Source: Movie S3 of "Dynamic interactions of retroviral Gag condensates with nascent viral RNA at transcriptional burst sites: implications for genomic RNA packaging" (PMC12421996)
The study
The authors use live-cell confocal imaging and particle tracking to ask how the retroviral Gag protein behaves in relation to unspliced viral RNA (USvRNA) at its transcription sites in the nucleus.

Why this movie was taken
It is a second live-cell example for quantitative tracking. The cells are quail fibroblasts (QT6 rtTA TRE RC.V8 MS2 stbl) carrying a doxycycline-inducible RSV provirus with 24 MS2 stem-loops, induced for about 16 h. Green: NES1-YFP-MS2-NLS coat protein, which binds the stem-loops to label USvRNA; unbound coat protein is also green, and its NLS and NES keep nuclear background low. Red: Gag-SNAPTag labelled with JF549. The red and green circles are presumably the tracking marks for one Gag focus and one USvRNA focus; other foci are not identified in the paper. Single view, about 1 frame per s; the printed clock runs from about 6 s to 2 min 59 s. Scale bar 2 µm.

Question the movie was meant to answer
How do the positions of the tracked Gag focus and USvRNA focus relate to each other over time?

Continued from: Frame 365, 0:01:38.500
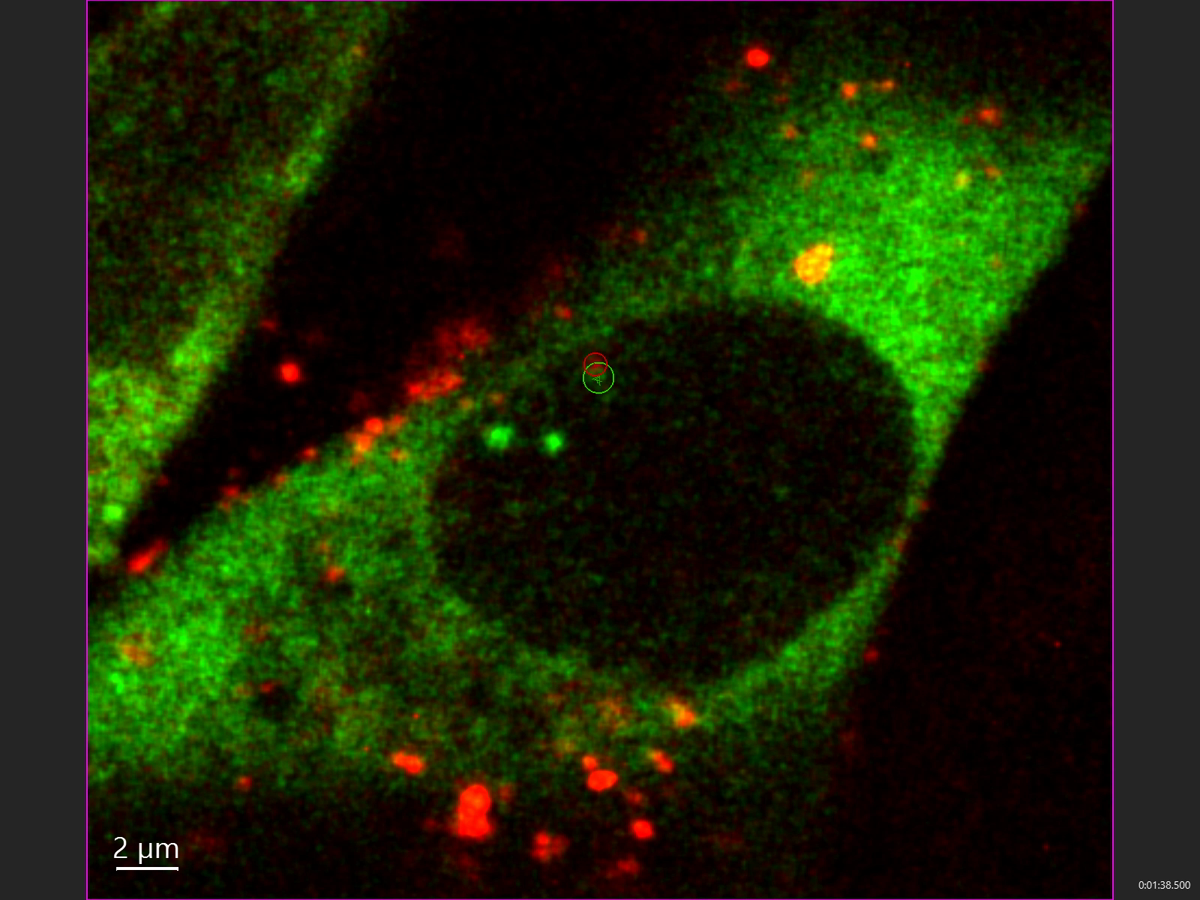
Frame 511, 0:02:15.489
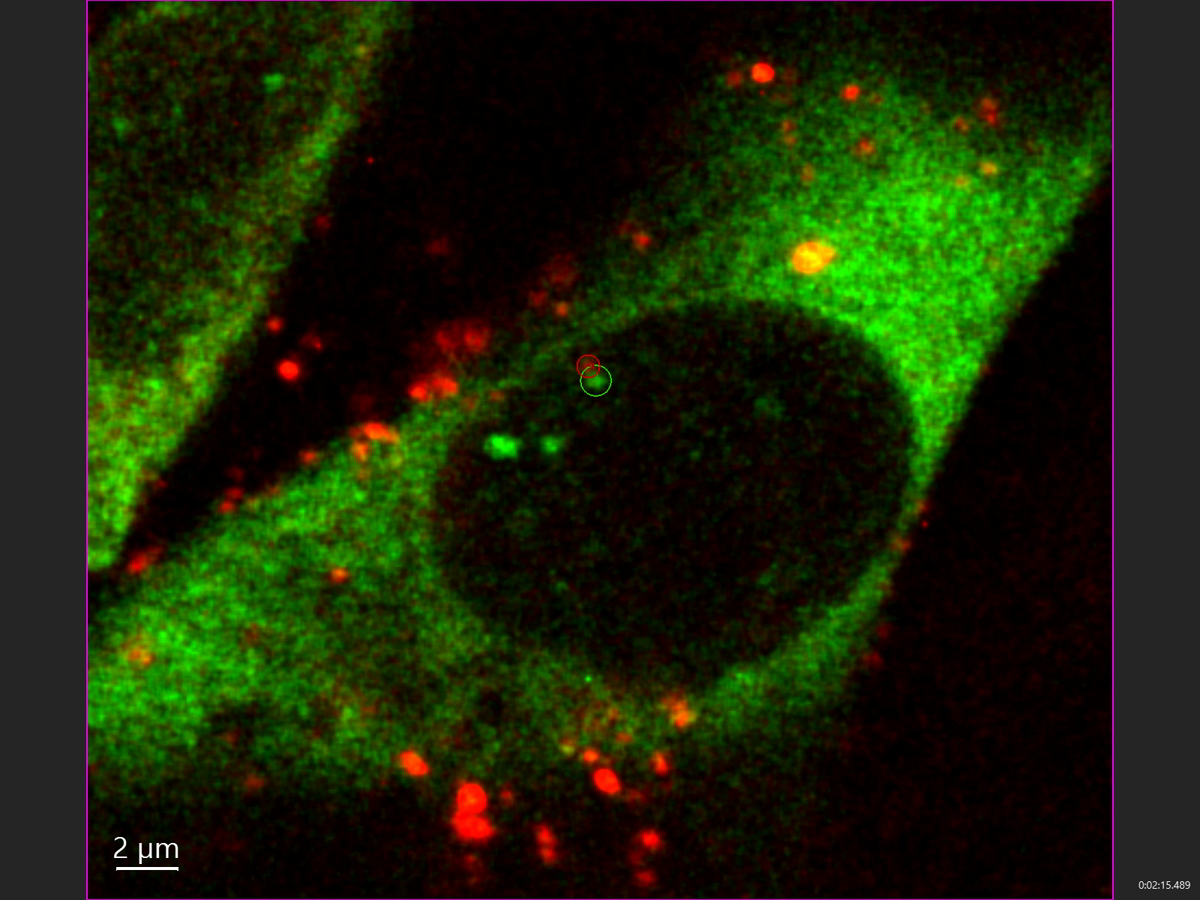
The tracked Gag and USvRNA foci make their closest approach yet, but partly because the focal plane shifts. From about 1:42 to 2:02 the marks lie mostly 0.2–0.4 µm apart. At about 1:50 and again at 2:00 the USvRNA focus fades so far that its mark drops out, just as the brightest USvRNA focus and the cytoplasmic coat protein dim together and Gag brightens. The two particles therefore probably lie at different depths, so their true distance is larger than it looks in one plane, and the near-overlap rests on a dim RNA signal. The RNA then returns beside Gag and the gap reopens to about 0.7 µm near 2:10, ending about 0.5 µm. Net displacement is small, about 0.25 µm for Gag and 0.15 µm for USvRNA. Renewed separation and return over two minutes makes chance passage unlikely and fits a flexible viral RNA-protein tether, though shared chromatin confinement could give the same pattern.

The bright USvRNA pair closes from about 1.75 back to 1.6 µm, so its earlier widening was probably reversible chromatin motion; neither focus gains obvious Gag.

The coalesced cytoplasmic Gag–coat-protein body remains single and more rounded. In the neighbouring cell, the late cytoplasmic coat-protein focus is gone, as expected for a mobile particle, while a focus in a dimmer region that is probably its nucleus, visible on and off since the start, persists and may mark USvRNA there.

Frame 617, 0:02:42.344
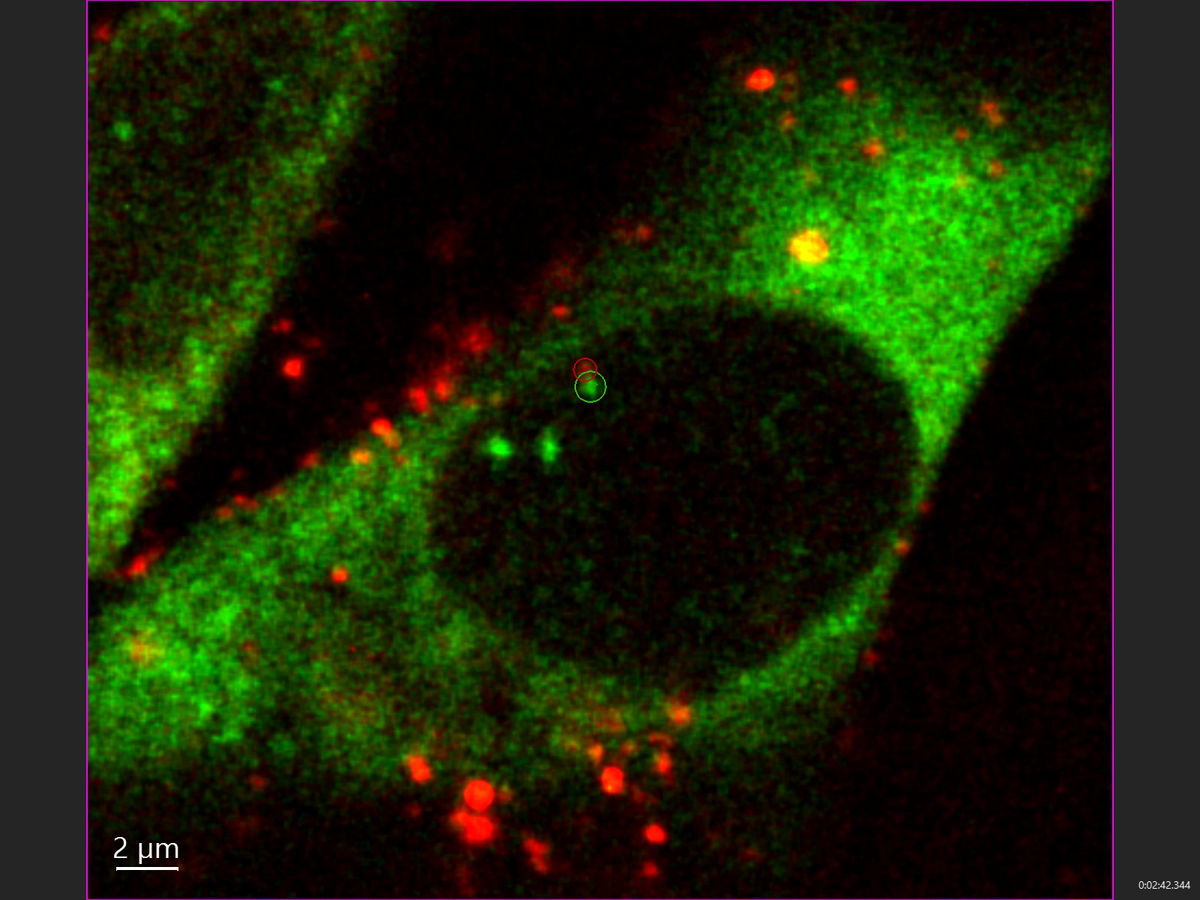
The tracked Gag and USvRNA foci remain confined neighbours inside the nuclear rim after another 27 s, still roughly 0.55 µm apart and never closer than about 0.4 µm, so the pair neither fuses nor escapes. The USvRNA focus is bright again through most of this time, so both particles are now well seen and their separation is real rather than a product of faint signal. Both have drifted the same way, Gag by about 0.1 µm and USvRNA by about 0.2 µm, but the bright USvRNA pair has also shifted by about 0.1 µm in a similar direction. Much of this co-movement is therefore probably nuclear or chromatin drift. The lasting proximity still fits a loose viral RNA-protein tether, without excluding separate anchors nearby.

The bright USvRNA foci end 1.6 µm apart and gain no obvious Gag. The smaller one looks elongated at times, possibly from RNA rearranging within it or from a second unresolved cluster.

The coalesced cytoplasmic Gag–coat-protein body is now nearly round and shifts about 0.3 µm away from the nucleus, so it still behaves as one assembly. In the neighbouring cell's probable nucleus, one coat-protein focus weakens while another, faint before, becomes clearer near its former place, more likely through focus changes than new RNA synthesis.

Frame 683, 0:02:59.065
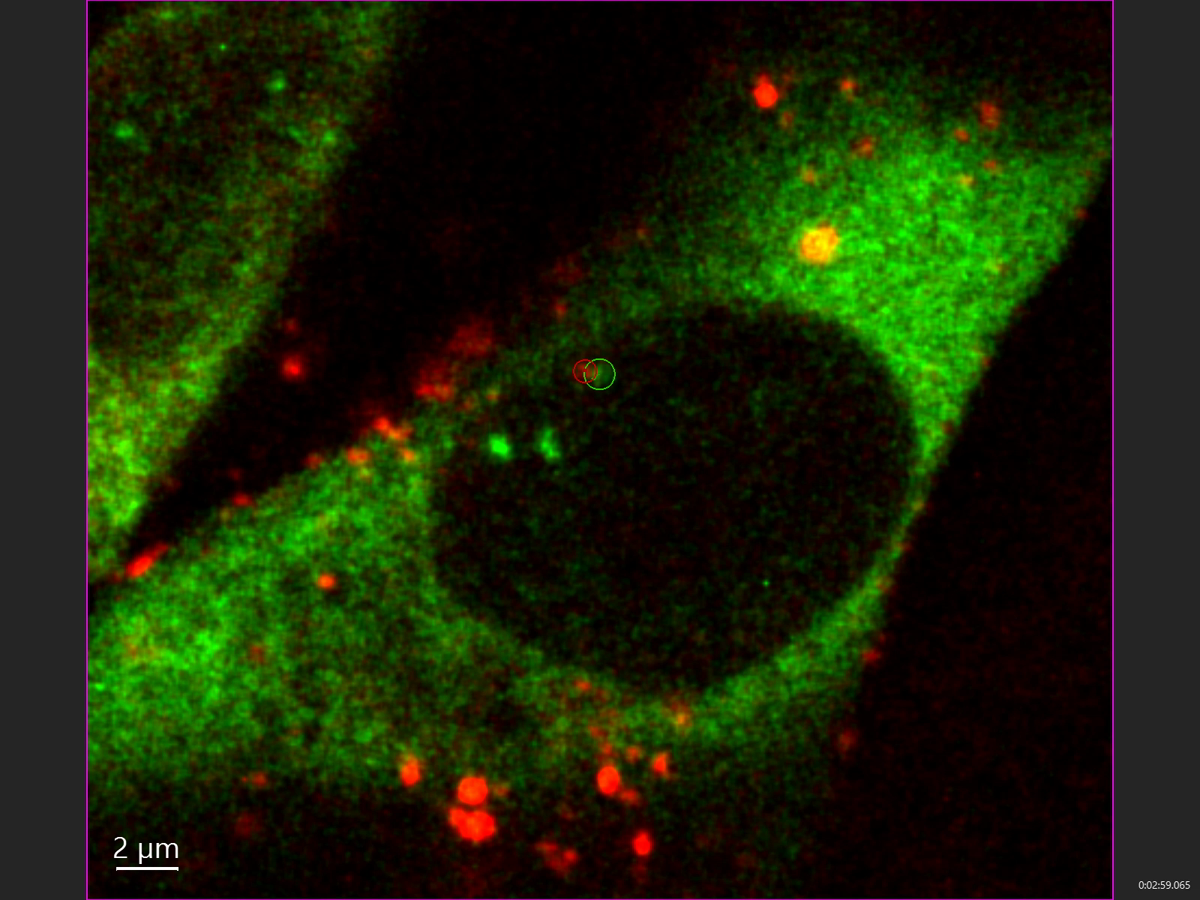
The USvRNA focus now moves independently of the nucleus yet stays beside Gag: it shifts about 0.5 µm over 17 s, while Gag and the bright USvRNA pair move no more than about 0.1 µm. The tracked RNA has swung about 60° around Gag, coming within about 0.3 µm near 2:51 and ending about 0.5 µm away, level with Gag along the rim. Nuclear drift cannot explain this, and the two did not step together. A flexible viral RNA-protein tether, with RNA pivoting around a Gag that stays put here, would fit; so would a loosely anchored RNA exploring the same chromatin pocket. The steady course argues against simple mislocalisation, although the RNA dims and Gag brightens in the last few seconds, probably another focus shift. Over nearly three minutes the pair shows sustained proximity without lasting merger or escape, but not proven binding.

The bright USvRNA foci remain roughly 1.6 µm apart without obvious Gag. The cytoplasmic Gag–coat-protein body moves about 0.3 µm intact. In the neighbouring cell's probable nucleus, both coat-protein foci are now distinct, supporting persistent RNA accumulations drifting through focus.

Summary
These quail fibroblasts transcribe the induced provirus into USvRNA, which serves as Gag mRNA and as the genome Gag packages. In other work, RSV Gag passes through the nucleus before assembling at the plasma membrane. From 0:06 to 2:59 a faint Gag focus and a faint USvRNA focus share a small territory just inside the nuclear rim. They start about 0.7 µm apart, narrow to about 0.35–0.55 µm by 1:06–1:15, come closest (mostly 0.2–0.4 µm) at 1:42–2:02, reopen to 0.5–0.7 µm and end about 0.5 µm apart. The closest approach falls when the RNA is dimmest and its mark twice drops out, while Gag brightens, so the two probably lie at different depths. Gag slides about 0.7 µm along the rim, USvRNA shifts about 0.3 µm, and Gag passes from one flank of the RNA to the other at about 1:10–1:20 while staying on the rim side. Two brighter USvRNA foci stay anchored nearby without obvious Gag. Cytoplasmic Gag–coat-protein complexes are more mobile: two join for good at about 0:31 and slowly round up. Gag clusters persist along and beyond the cell margins throughout.

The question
The movie answers this partly. The tracked Gag and USvRNA foci remain close neighbours for nearly three minutes, mostly 0.3–0.7 µm apart, with repeated approach and no lasting merger or escape (0:06, 0:47, 1:14, 2:15, 2:59). Averaged over many seconds, they are two separate foci rather than one shared spot. This sustained proximity makes a chance passage unlikely and fits a dynamic, loosely tethered association near an RNA-rich site. The foci do not move as a rigid unit: Gag changes flanks by about 1:20, and USvRNA swings about 60° around a nearly still Gag between 2:42 and 2:59. Binding is unproven, because shared chromatin confinement could give the same pattern. The foci are also faint and seen in one plane, so their distance in depth is missing.

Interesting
1. The brightest nuclear USvRNA foci show no obvious Gag, while a faint one has Gag beside it. In earlier work with transfected cells, Gag lay at the large RNA foci in 73% of cells [PMC7157774], so this may be a site between visits, or Gag may engage only some RNA populations. I am confident of the pattern in this cell and plane, but not of its cause. Counting Gag at many sites in 3D, with proviral DNA and intron labels, would test it.

2. Two cytoplasmic Gag–coat-protein complexes touch and part at about 0:12, join again at about 0:31, and pass from dumbbell (about 2 µm long) to pear to a nearly round body (about 1.4 µm) by 2:42. Such slow rounding suggests viscous condensates, which RSV Gag and its RNA form in vitro [PMC11769450], but complexes on merging endosomes could look alike. Lasting union is fairly sure, though not its mechanism. FRAP, endosome markers and 3D imaging would help.

3. At the cell margin on the side of the nucleus away from the tracked pair, two Gag foci meet at about 0:46; the joined cluster moves about 0.8 µm, largely toward the cell, by 1:40, then shifts by no more than about 0.4 µm. It may have docked at the membrane, or be released particles adhering outside. Its meeting and later stability are clear; docking is a guess. A membrane marker with TIRF, and a budding-defective Gag, would separate these.

